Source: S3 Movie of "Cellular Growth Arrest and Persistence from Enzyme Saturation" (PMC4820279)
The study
The authors combine mathematical models with experiments on Escherichia coli using lactose as sole carbon source, to ask how the balance between making and consuming a metabolite affects growth of single cells and populations.

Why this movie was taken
It is one of four time-lapse movies at different lactose concentrations (0.1, 1, 2 and 50 mg/ml); this one is 2 mg/ml. The cells are E. coli B REL606 lacI− carrying a chromosomal PlacO1-GFP reporter, expressed constitutively in this strain. They were acclimatised to their lactose concentration, then grown in a microfluidic chamber at 37°C with constant perfusion of fresh medium and air (100x oil objective). Single panel, composite: bright field is shown in blue, GFP in green, the red channel in red; green plus red looks yellow. The authors use GFP level as a growth-rate sensor, taking lower fluorescence as faster growth. The red channel is for propidium iodide, a dead-cell stain; the methods say it was perfused at the end of the experiment, so whether it is present during this movie is unsure. Dark spots are silicone support structures. One frame every 2 min; no clock or scale bar is printed.

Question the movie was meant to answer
How do individual cells grow over time at this lactose concentration, and how alike or different are they in growth and fluorescence?

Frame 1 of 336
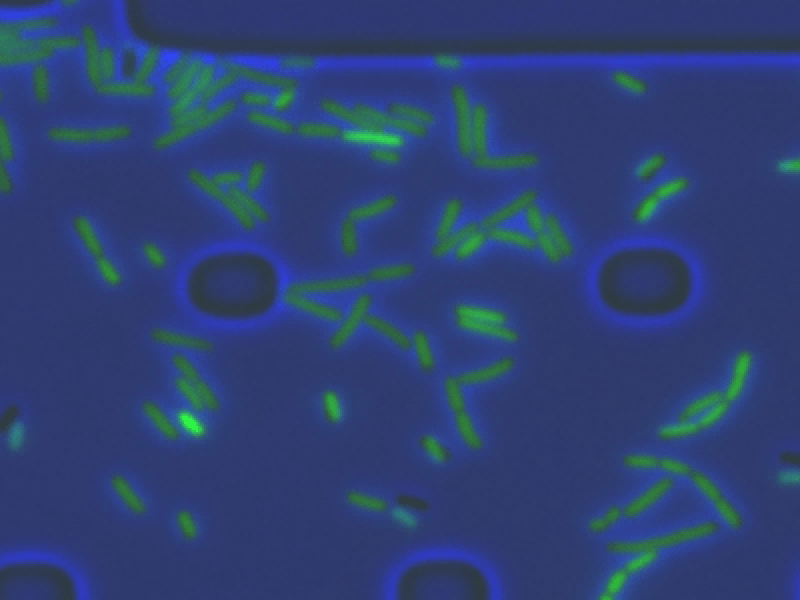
These are lactose-fed *E. coli* in a thin chamber where perfused medium keeps sugar and oxygen supplied. The permease LacY imports lactose with protons, and β-galactosidase (LacZ) splits it into glucose and galactose, which feed glycolysis and growth. Without the LacI repressor, cells make this machinery constitutively, so differences between them should not come from lac induction switching on or off. What could differ is the balance between sugar release and sugar use, and excess uptake or intermediates could burden a cell. GFP from PlacO1 is also unrepressed. If it is stable, as most GFPs are, growth and division are its main route of loss, so a dim cell has probably been diluting it quickly.

The population already looks proliferative but uneven. Long rods, some apparently constricted at midcell, lie end to end or side by side in small groups, probably recent sisters. Most share similar, modest GFP, while a few are several-fold brighter, including a short cell and a long one touching dim neighbours. Since those neighbours share the same medium, the difference is more likely internal: slower growth, or noisy expression. No cell shows clear red signal, but that says little about death if propidium iodide is absent. One frame cannot give growth rates; following lineages will test whether bright cells really lag.

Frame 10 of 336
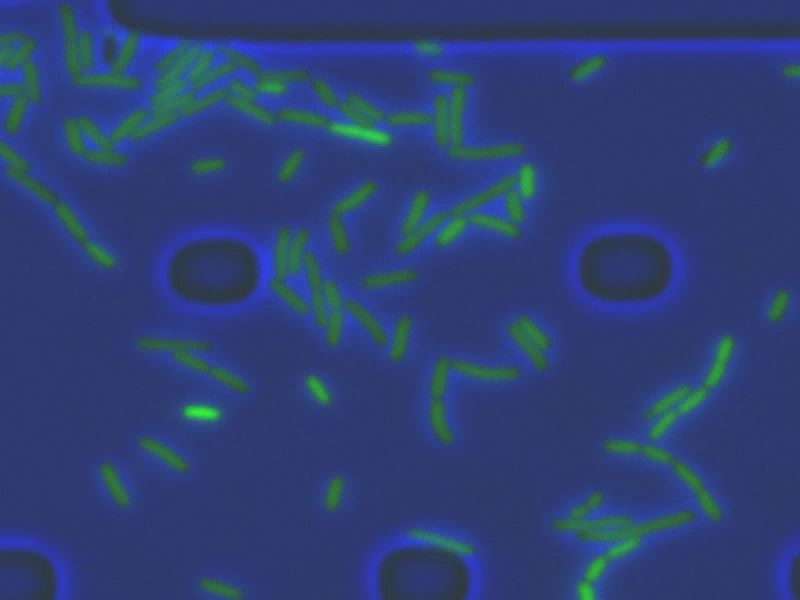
Over these 18 minutes, growth is slow and flow does most of the rearranging. Many dim rods that can be followed end only about a tenth longer, including the two arms of an L-shaped group. Lactose-fed growth here probably doubles mass in well over an hour, though this short interval is a rough gauge. *E. coli* B strains are generally nonmotile, so perfusion probably swings rods about their contacts, carries a small cluster against a pillar, and removes loose cells, including a bright pair. Washout and arrival mean cell number cannot be read as growth.

The bright long cell and bright short cell remain bright and scarcely lengthen. This fits slow dilution of GFP, but the difference from dim cells is still near measurement error.

One dark rod beside the upper wall stays GFP-negative throughout, so it may be dead and leaky, or non-expressing. Dark-and-fluorescent doublets elsewhere are probably single drifting cells caught between exposures.

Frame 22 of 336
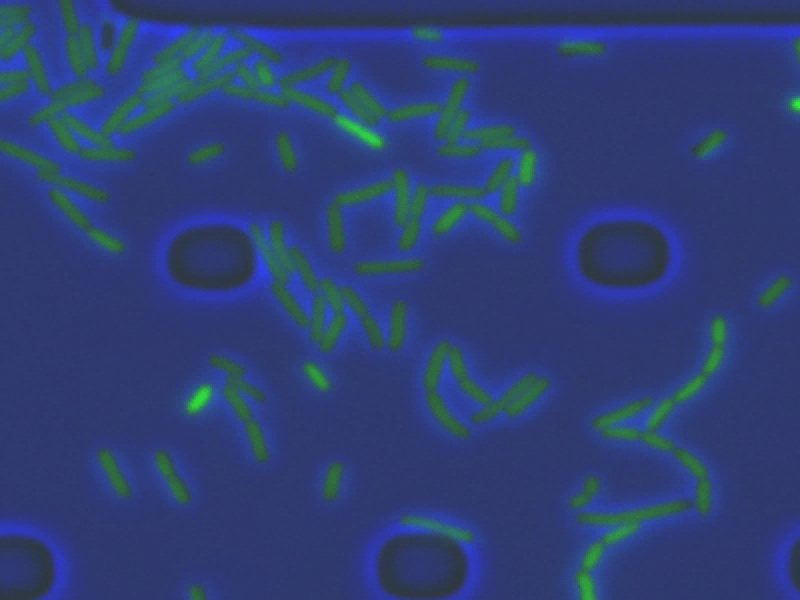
Growth now separates the population, but not neatly by GFP level. Some dim rods are making envelope steadily: one free rod between the pillars lengthens by about a quarter to a third in 24 minutes, so the earlier "well over an hour" doubling estimate was too slow for the fastest cells, which manage roughly an hour. Others gain only 10 to 15%.

Long rods beside the pillar and in the triangular group now split into shorter rods that hinge at the junction, probably completed septation followed by sisters separating.

The bright long cell, the brightest short cell and other bright short cells scarcely elongate, supporting slow dilution. Yet several dim short cells also barely lengthen, so low GFP does not guarantee fast growth; they may have stalled recently, express less, or have only just divided. A shared lactose supply thus gives unequal growth, perhaps through differing metabolic states. The GFP-negative rod by the wall remains inert.

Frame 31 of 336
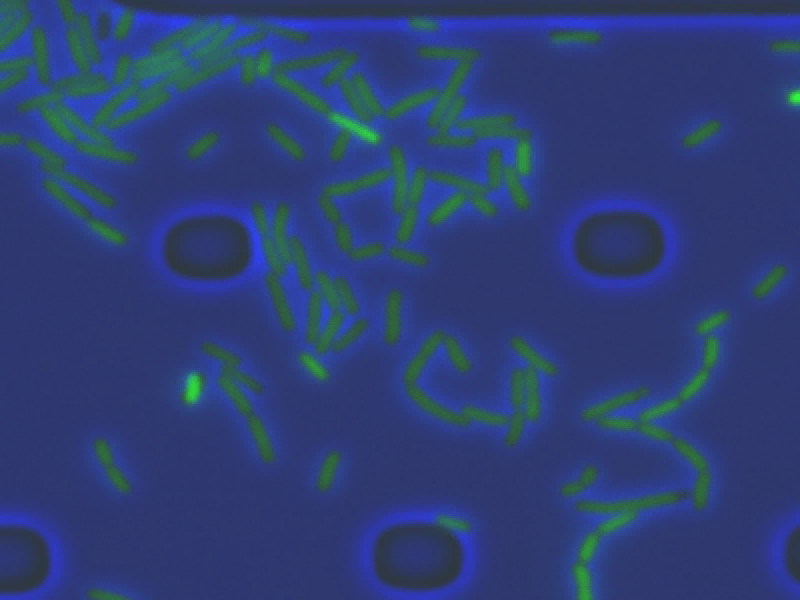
Several dim, well-fed lineages finish cell cycles here, turning slow elongation into separate cells. The long free rod between the pillars first bends at midcell, then parts into two sisters hinged at their new poles. The lower arm of the L-shaped group kinks the same way, and a rod by the pillar cluster has also split. Septal peptidoglycan is probably being cut quickly at the end, after the much slower mass gain: the free rod and its daughters together lengthen only about a tenth in 18 minutes, so its earlier hour-scale doubling is not clearly sustained.

One cell probably dies. The short end cell of the straight file beside the winding chain loses most of its GFP within about six minutes, while the rod attached to it stays fluorescent, and then stays dark in place. Loss that fast cannot be growth dilution; a leaky envelope letting GFP out is likelier.

The brightest long and short cells neither lengthen measurably nor divide, strengthening the link between strong GFP and slow growth. Some isolated dim short rods again gain little, so the converse still fails. One dim rod lodged beneath the bright long cell drifted in; it is not that cell's daughter.

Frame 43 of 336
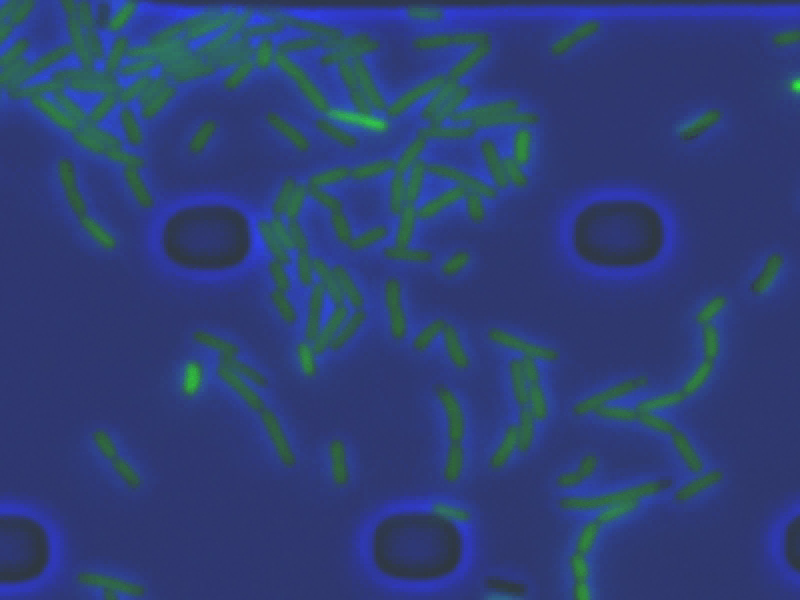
Sister cells are separating: the main events are late cell-cycle steps, with mass gain still slow and unequal. The L-shaped family, now a C-shaped chain, breaks at its corner within about four minutes and leaves two hinged pairs, one swinging away. Beside the pillar, two parallel rods and the rod below them become zigzags of shorter cells over roughly ten minutes. Amidases have probably cleaved the last shared septal wall, with flow pulling the new poles apart. The long winding chain also kinks sharply at one junction, leaving its terminal cell askew.

Growth remains cell-specific. A dim rod newly lodged across the small stack between the lower pillars lengthens by about 15 to 20% in 24 minutes, a doubling near an hour and a half and the fastest clear gain here. The earlier free sister pair gains about a tenth, and an isolated short dim rod almost nothing. The bright long and short cells remain essentially static, again consistent with weak GFP dilution.

Perfusion continues removing cells, including one near the upper-left pillar. The GFP-poor cell at the end of its file stays dark.

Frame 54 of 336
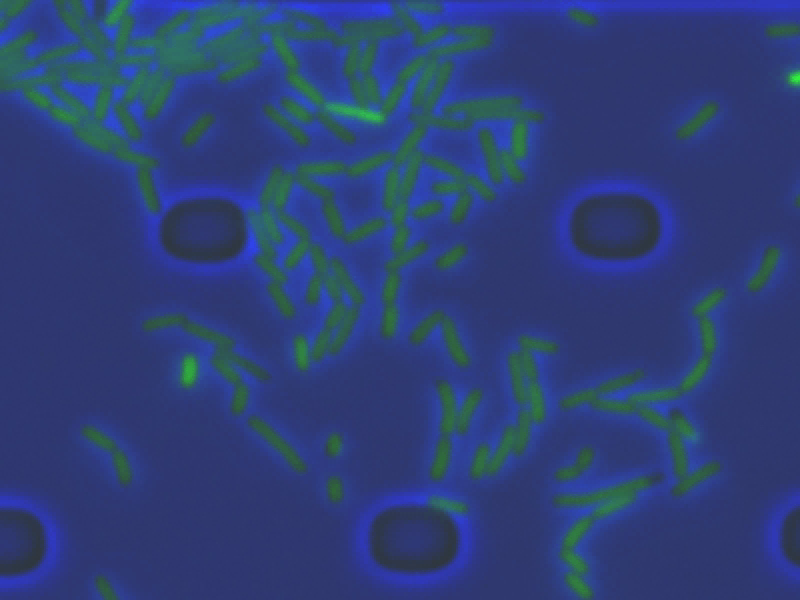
Division runs through many dim lineages here, so a cell that elongates slowly is not necessarily arrested. An isolated short rod above the lower middle pillar constricts, then splits into two stubby daughters that drift apart; their combined length is at most about a fifth above the mother's. It was probably late in its cycle, with new wall going largely into the septum and new poles. Its small size therefore does not mark it as newborn.

Elsewhere, the pair at lower left opens into a V while gaining under a tenth in 22 minutes, so sisters can part with little new mass. A rod in the family beside the bright short cell breaks into two, as do rods in the network beside the pillar. The rod capping the small stack loses one half within about four minutes, suggesting sister separation followed by flow displacement.

The bright long and short cells still neither lengthen measurably nor divide, consistent with slow GFP dilution. The extra cells beside the long one and at the end of the lower-left chain appear abruptly, so they probably lodged there.

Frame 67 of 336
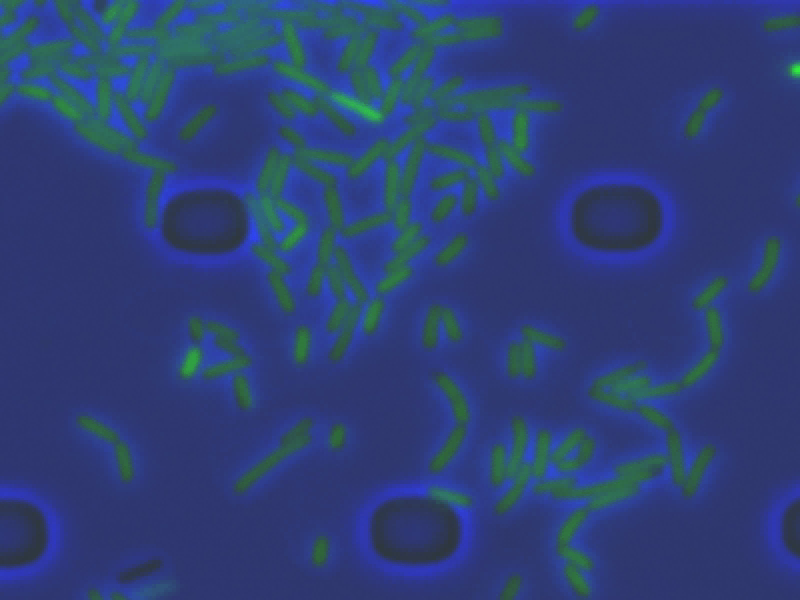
Septation keeps releasing sisters, and the freed joints let flow fold and break up clonal groups. The straight file below the central network kinks at one junction within about four minutes, then its end cell swings against neighbouring rods. A rod left of the bright long cell splits, one half pivoting away, and a free rod near the right pillar bends and parts at midcell. The stack between the lower pillars breaks apart abruptly, and most of its cells are carried into the group nearby, so that crowding is redistribution rather than a growth burst.

Mass gain remains modest: the lower-left pair and several isolated rods gain roughly 10 to 20% in 26 minutes, implying doubling nearer two hours than one. The two stubby daughters grow little after division, and one drifts off.

The bright long cell keeps its length and GFP, still consistent with little dilution. The bright short cell is also no longer; it may be slightly dimmer, which growth cannot explain, so bleaching, focus or expression could contribute.

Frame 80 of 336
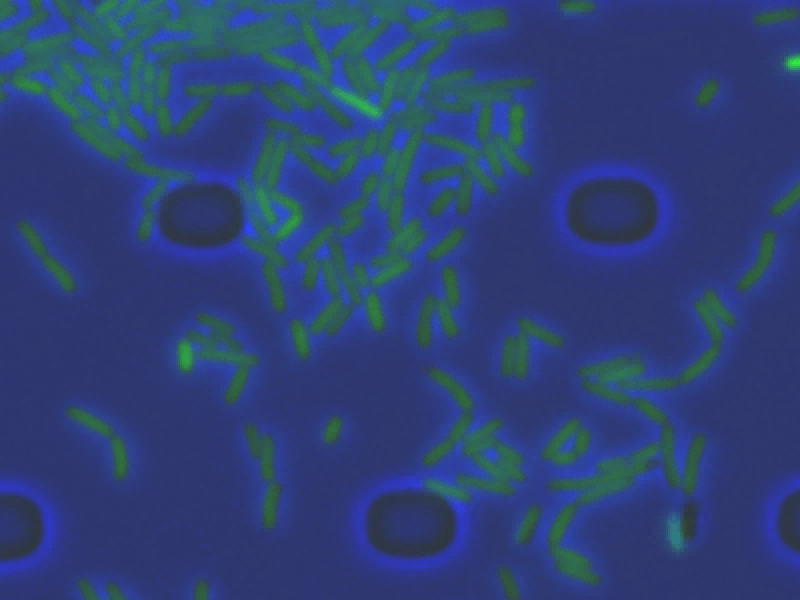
Separation of sisters turns the central network into shorter, more mobile rods. The file between the pillar and the crowded region holds its open polygon for most of the 26 minutes, then buckles and breaks into short pieces within about ten. Septa probably finished at different times, and one weakened joint let flow collapse the rest. At lower left, a long file of sisters separates into jointed cells with no clear gain in total length. One daughter of the free pair near the right pillar is swept away.

Growth quickens a little in free cells: the lower-left pair gains about 15%, the bent rod at the right perhaps 15 to 20%, and an isolated short dim cell about a tenth. The pair had gained under a tenth in a similar time before it hinged, so its growth rate is not fixed. The bright long and short cells again neither lengthen nor divide, so slow dilution still fits.

The stack by the lower pillar shifts as a block, and the long free rod at the left drifted in. A dark-and-fluorescent doublet beside the right-hand chain probably reflects movement between exposures, not lysis.

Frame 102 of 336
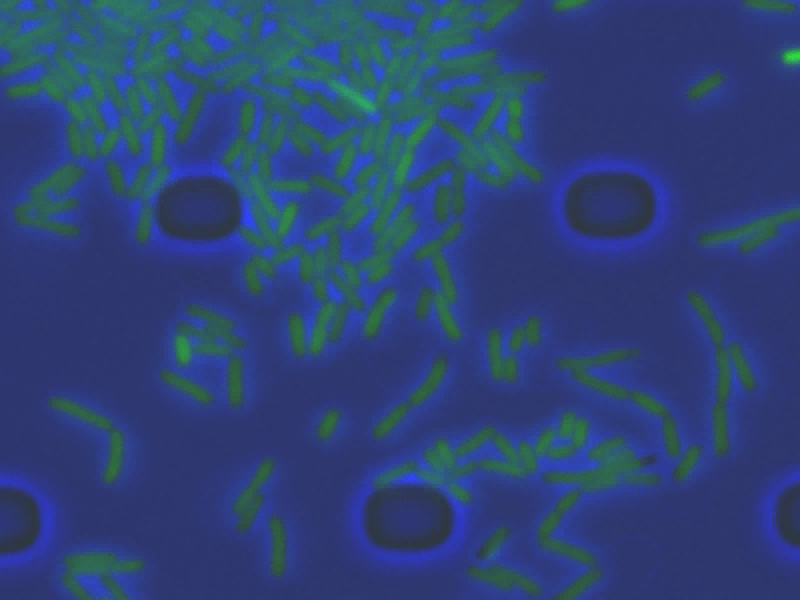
Division still outpaces visible mass gain, and loosened sisters are packing the upper colony more tightly. Beside the upper-left pillar, long parallel rods give way to shorter ones, and the gaps above them fill. Growth, shifting cells and arrivals probably all contribute, and the haze suggests rods are overlapping in depth. Below, a folded file stays compact for most of the 44 minutes, then opens into a zigzag still joined at its poles, as if some septa were only partly cleaved.

Free cells now grow more steadily. The lower-left pair gains roughly 25% and an isolated rod at upper right about 30%, both near a two-hour doubling. The dim short cell near the lower pillar adds about 15% and does not divide, so it is growing slowly rather than stalled, despite the same perfused lactose.

Two moderately bright rods forming a V beside the pillar come apart within about eight minutes, so intermediate GFP does not mean arrest. The bright long cell keeps its length yet looks dimmer; without growth, bleaching, defocus or lower expression is likelier than dilution.

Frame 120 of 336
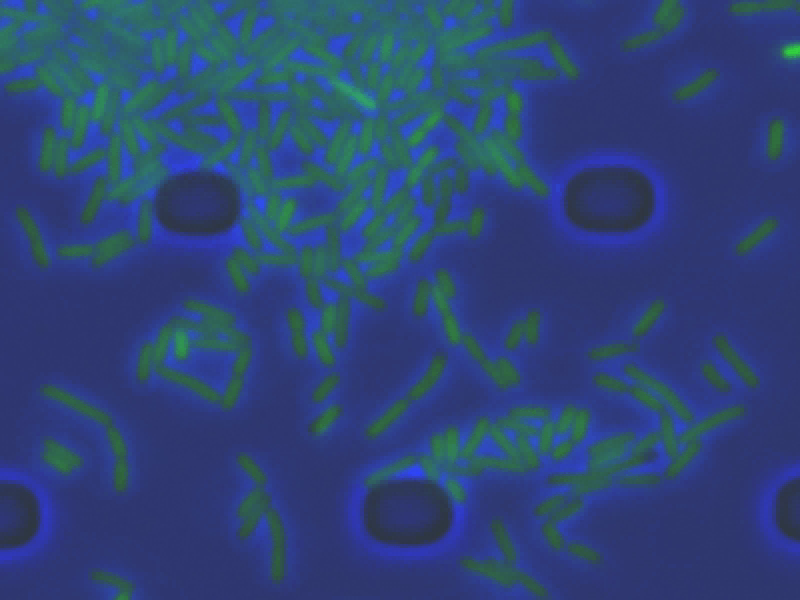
Separation of sisters now takes apart several lower families faster than the cells add mass. The long right-hand chain breaks and folds within about 12 minutes, its pieces joining neighbouring rods or drifting loose, and the zigzag below gives way to short rods. Septa probably matured over longer, leaving weak joints for flow to open. The lower-left pair gains about 20% in 36 minutes and the central pair about a tenth, implying doubling nearer two to three hours. The isolated short rod grows modestly; its companion appears abruptly and probably arrived by flow.

The bright short cell in the ring of rods fades without elongating, so growth dilution cannot explain it. The bright cell at the far right stays bright, arguing against uniform bleaching; local overlap, defocus or lost expression are likelier.

In the lower-right crowd, the small cell that lost its GFP in the first hour is still dark and still sits at the end of the same file. It has not regained fluorescence or grown, which supports death with a leaky envelope, though nothing here reports its membrane directly. Above the left pillar, swinging and lengthening rods close the gap.

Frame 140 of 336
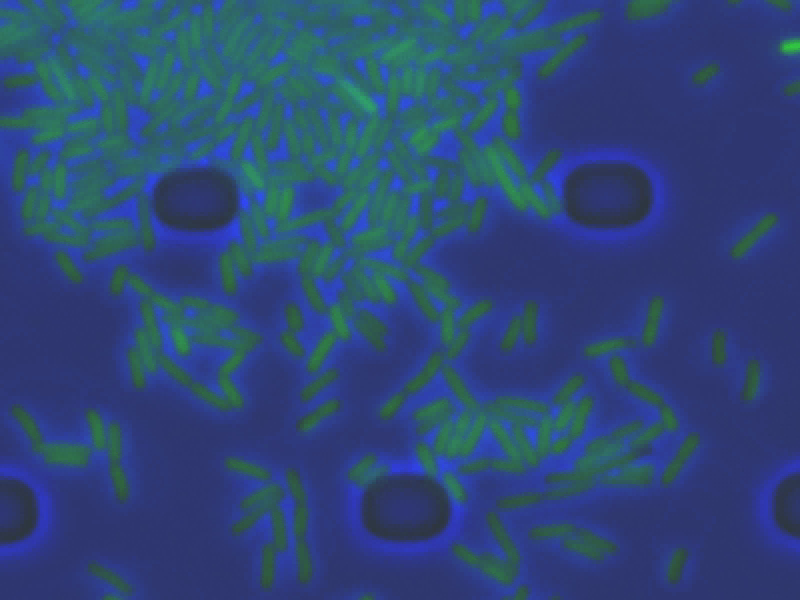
The upper colony is now probably pushing itself outward as its cells elongate against one another. Its left flank spreads steadily around the pillar over 40 minutes, taking in rods that had lain free below, while crowded cells turn into parallel patches. That gradual advance differs from the sudden jumps caused by flow, though cells pushed in from outside the view could contribute. Where rods overlap in depth, added GFP haze makes brightness a poor guide to any one cell's growth.

Free cells remain unequal. Two short rods below the colony lengthen by about 30%, nearer a two-hour doubling than the slower recent estimates; the isolated rod beyond the right pillar gains about 15%. The lower-left pair breaks into shorter rods, its last rearrangement taking about six minutes, consistent with sister separation. The parallel file beside the lower pillar drifted in, as did the rod on the ring.

The bright long cell still does not elongate, and the far-right cell stays bright.

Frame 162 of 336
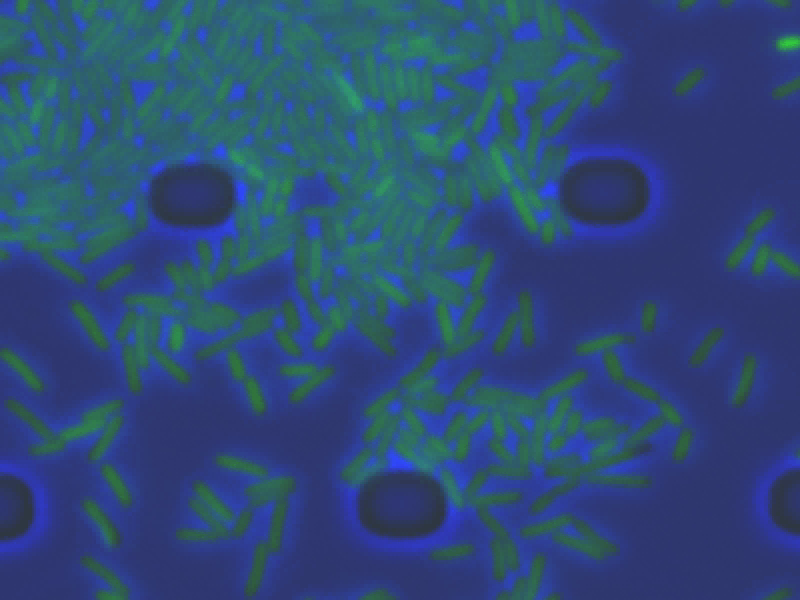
The upper colony keeps expanding as its rods elongate and divide. Over 44 minutes its left flank spreads gradually past the edge of view, and its lower margin advances beneath the left pillar. The right flank instead shifts outward abruptly, within about six minutes, so stored crowding pressure or flow probably moved already-packed cells. The ring below also breaks open within about six minutes, its long side giving way to shorter, loose rods.

Free cells still grow unequally but steadily: the paired rods below the colony and short rods toward the right gain roughly 15 to 30%, near a two-to-three-hour doubling. The isolated rod beyond the right pillar separates into two hinged sisters; the nearby extra rods drifted in.

The moderately bright cell beside the left pillar lengthens and appears to constrict, again showing that raised GFP need not mean arrest. The brightest far-right cell, the bright long cell and the ring's bright short cell show little growth. The last still outshines its neighbours, so its earlier fading was probably partly overlap or focus.

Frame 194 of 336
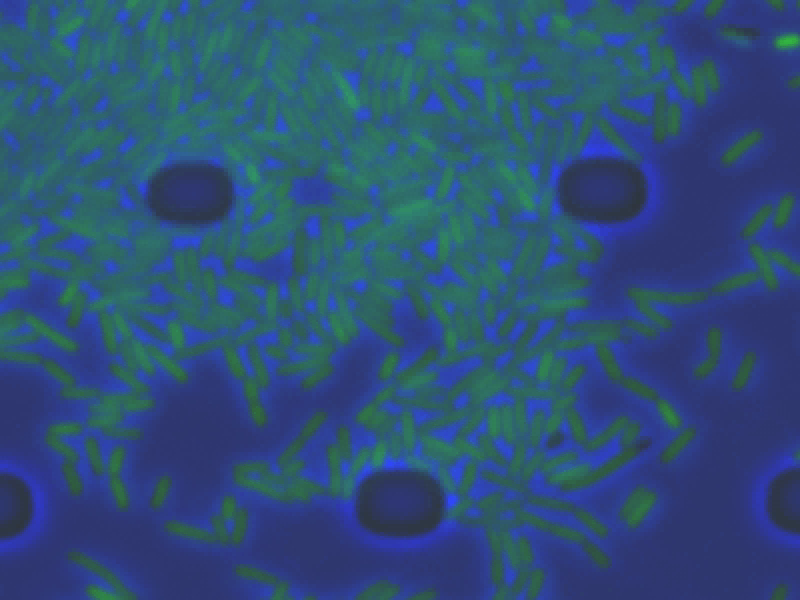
The upper colony is filling its confines, probably because many moderately growing rods now add length against one another. Over 64 minutes its front closes the gap beside the right pillar, mostly within the first 45, and then meets the lower group, while its lower margin takes in the remains of the broken ring. The bulging margin moves forward gradually, unlike last interval's sudden shift, so growth pressure fits better here, although cells drifting in also help to join the groups.

Free cells imply similar rates: one short rod at the lower group's edge lengthens by roughly a third, and an isolated rod below the right pillar bends and becomes two hinged sisters with modest total gain. Doubling remains above two hours. The brightest far-right cell still scarcely elongates. The end cell of the chain bordering the lower group brightens in GFP by about a fifth while lengthening by only about an eighth, so synthesis is outrunning dilution in one slow-growing cell, and at an open edge rather than in the crowd.

Flow works differently: it loosens the small file left of the lower pillar, carries part of it against that pillar, and lodges a chain on the right. In the lower group, a second GFP-poor cell is uncovered as neighbours move, and persists; it may be dead or non-expressing.

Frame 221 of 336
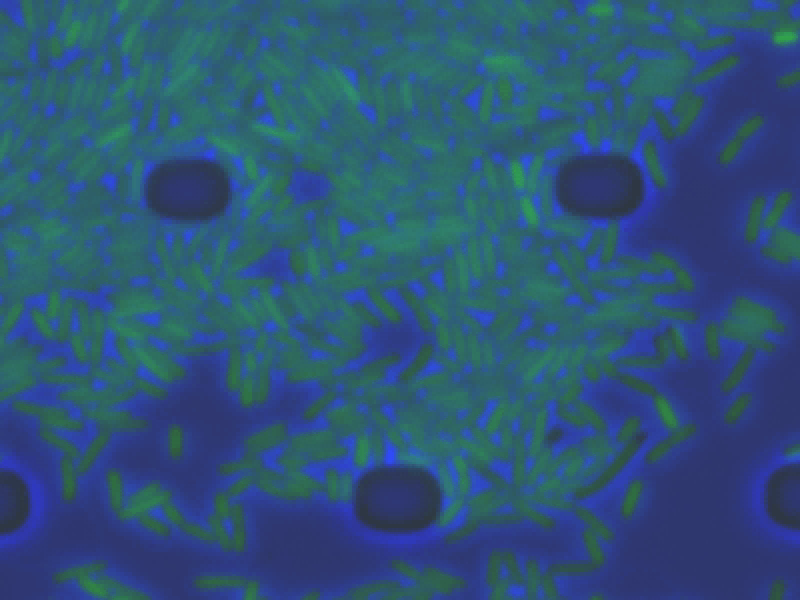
The upper colony continues to advance, probably because growing rods press against neighbours and slide into open space. Over 54 minutes its margins beside and below the right pillar creep outward. The cleft above the lower group first opens within about ten minutes as rods shift, then gradually narrows to an enclosed pocket, as growth pressure would predict. Growth is not the only source: the right-hand chain vanishes within about 18 minutes, and compact, overlapping clumps arrive abruptly at the right.

The isolated rod beyond the right pillar lengthens by only about 15%, implying a doubling near four hours if typical, so the recent two-to-three-hour rate is not shared by every uncrowded cell. The far-right bright cell still scarcely elongates.

Beside that pillar, two end-to-end rods, probably sisters, stand out brighter by 26 minutes. Slower growth or higher expression could concentrate GFP, but changed overlap or focus may simply reveal them. The two GFP-poor cells persist.

